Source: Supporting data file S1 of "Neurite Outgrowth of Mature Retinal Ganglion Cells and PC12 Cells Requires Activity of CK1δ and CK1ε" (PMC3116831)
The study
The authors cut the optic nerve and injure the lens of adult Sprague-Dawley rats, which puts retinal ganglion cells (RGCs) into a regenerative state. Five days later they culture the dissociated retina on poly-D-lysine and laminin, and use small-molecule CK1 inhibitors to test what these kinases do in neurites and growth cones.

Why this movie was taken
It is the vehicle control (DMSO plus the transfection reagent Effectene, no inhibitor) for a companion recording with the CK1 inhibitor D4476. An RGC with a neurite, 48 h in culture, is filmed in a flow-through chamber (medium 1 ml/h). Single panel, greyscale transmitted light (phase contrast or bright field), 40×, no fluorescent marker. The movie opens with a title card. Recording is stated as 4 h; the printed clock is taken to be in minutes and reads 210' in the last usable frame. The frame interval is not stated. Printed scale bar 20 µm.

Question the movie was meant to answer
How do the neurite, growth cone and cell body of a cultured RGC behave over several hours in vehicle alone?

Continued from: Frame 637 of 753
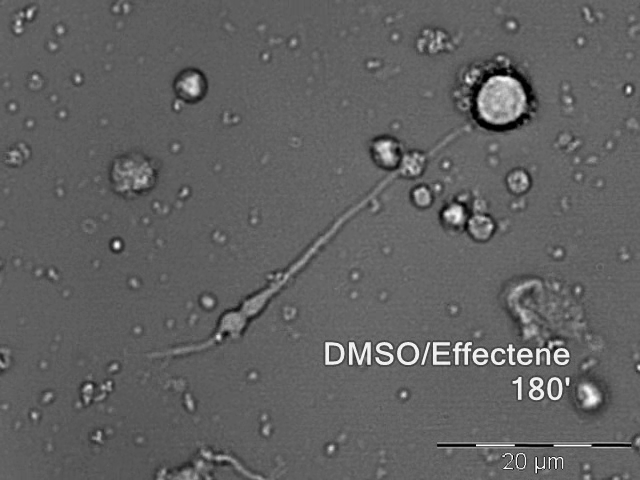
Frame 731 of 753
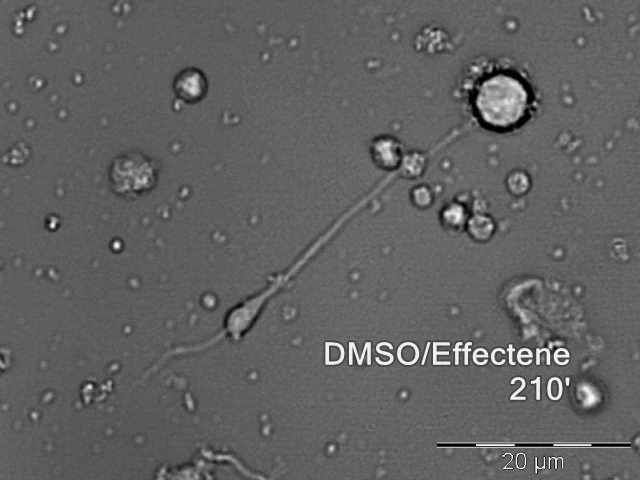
The growth cone ends this interval steering back toward the axon's original line, while the split swelling behind it reunites. The distal process lengthens, shortens, regrows and wavers, with only faint, fine side filopodia; by the current frame its last 4 µm or so curve parallel to the older shaft as a slender, tapered tip. Actin assembly probably shifted to that flank, but with so many earlier probes lost, one late view does not show a lasting turn.

The two lobes join gradually into one teardrop, whose leading end draws back slightly toward the soma, leaving a longer thin segment ahead. Probably axoplasm or organelles flowed back together, which weakens both the separating-packets and incipient-branch readings. The particle on the shaft barely moves now that it has reached the two fixed bumps, so its carriage has stalled there.

At the 210' label the soma remains round and the shaft continuous. This RGC therefore stays motile in vehicle without collapse, although its protrusions are thinner and change less than in the first hours, and sustained elongation remains unproven.

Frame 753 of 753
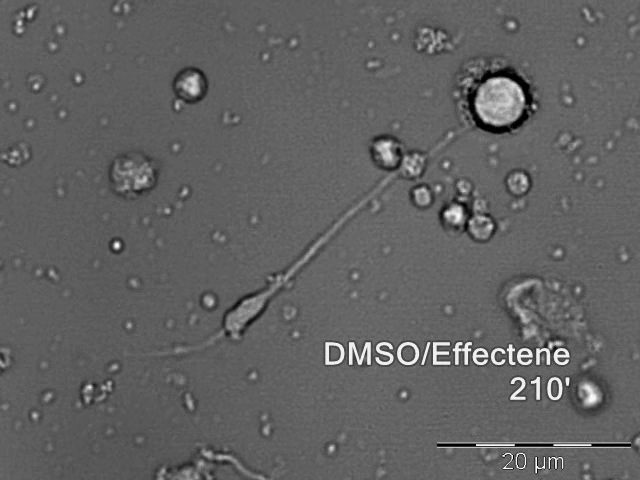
The growth cone has given up its late steering and gone back to its bent heading. The curved tip is lost first, leaving a process several micrometres shorter. A fine process then regrows, fastest early on, and ends as a faint, nearly straight thread that scarcely changes through the last few minutes. The earlier curve was therefore another probe, probably actin-driven and held by little adhesion or microtubule support.

The teardrop swelling lengthens into a slimmer, angular spindle without moving along with the tip, fitting redistribution of axoplasm or organelles at a still-anchored bend. The particle on the shaft stays put, and the soma stays round.

By the printed bar, the tip is now about 43 µm from the soma's edge, against about 42 µm when the vehicle label appeared. The difference lies well within the tip's swings of several micrometres, and the end of the neurite is now only this thin thread, so no lasting extension is shown. To the last image, still labelled 210', this RGC remains continuous and uncollapsed in vehicle, but its growth cone is quieter than in the first hours; one cell cannot say why.

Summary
The retinal ganglion cell holds a continuous axon while its growth cone explores. Actin assembly probably extends filopodia, and those without lasting adhesion or microtubule support are withdrawn. Before the vehicle label (frames 91-155, about half an hour if the clock steps are even), the tip forked repeatedly and its distal few micrometres turned to a new heading, which then held. After the label (frames 157-753, about 4 h), it cycled between blunt, forked and tapered forms without collapsing. This activity was vigorous until about the 120' label and then weakened; by the end, change at the tip was roughly half what it had been at 60'-90', more than the small loss of image contrast explains. Behind the bend, a thickening became a swelling by 120', split by 180' and rejoined during 210', while the distal segment thinned. The soma stayed round.

Measured straight from the soma's edge, the tip is about 35 µm away at first view, 38 µm at frame 119, 42 µm at 0', 44 µm at 120' and 43 µm at the end. Brief probes reached about 46 µm. Most of the gain came before vehicle; the net change under vehicle is smaller than the tip's own swings.

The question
Partly answered. In vehicle, this growth cone stays motile but barely elongates, the shaft stays continuous and the soma intact (frames 157, 453, 753). Exploration preceded the label, and DMSO/Effectene caused no collapse. The neurite was not unchanged, however: protrusion weakened after about 120'-150', the distal part thinned and a large swelling formed. The movie cannot say whether vehicle, flow, illumination or normal pausing caused this.

The companion cell shows what collapse looks like. Shortly before its 60' label in D4476, its spread growth cone rounds into a bulb and pulls back, the thinned neurite beads, and an axon over 200 µm long shrinks almost to the soma by 210'. Nothing like that happens here. With one cell per condition, the contrast fits a need for CK1 activity but cannot prove it.

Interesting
1. Growth-cone activity fades as the swelling behind the bend grows. The smooth shaft at 0' carries a swelling about 8 µm long at 210', with a thin process beyond. Organelles or microtubules could be piling up behind a stalling tip, or this could be early retraction; in NG108-15 cells, growth-cone collapse can end in either retraction or a controlled halt of extension [PMC3705140]. The change is clear, its cause uncertain. Mitochondrial and EB3 imaging, with untreated and unilluminated controls, would help separate these.

2. A particle caught on the shaft at about the 120' label is carried nearly 3 µm toward the tip in about an hour, while two bumps on the same flank stay still. This suggests slow movement of the surface membrane more than forward drift of the whole axon, unless the bumps are fixed to the substrate. Beads placed on the axon beside labelled docked mitochondria would test it.

3. The axon's heading outlasts many tip probes. A stable adhesion or bent microtubule bundle could store direction. I am fairly confident of the persistence, not the mechanism. Paxillin and microtubule imaging, then local laser release of the bend, could test it.

4. The soma measures only about 7 µm, roughly half the companion cell's soma by that movie's own bar. The scale may be wrong, the cell may be unusually small, or its identity may be mistaken. Stage-micrometer calibration and post-recording RBPMS and βIII-tubulin staining would resolve this.

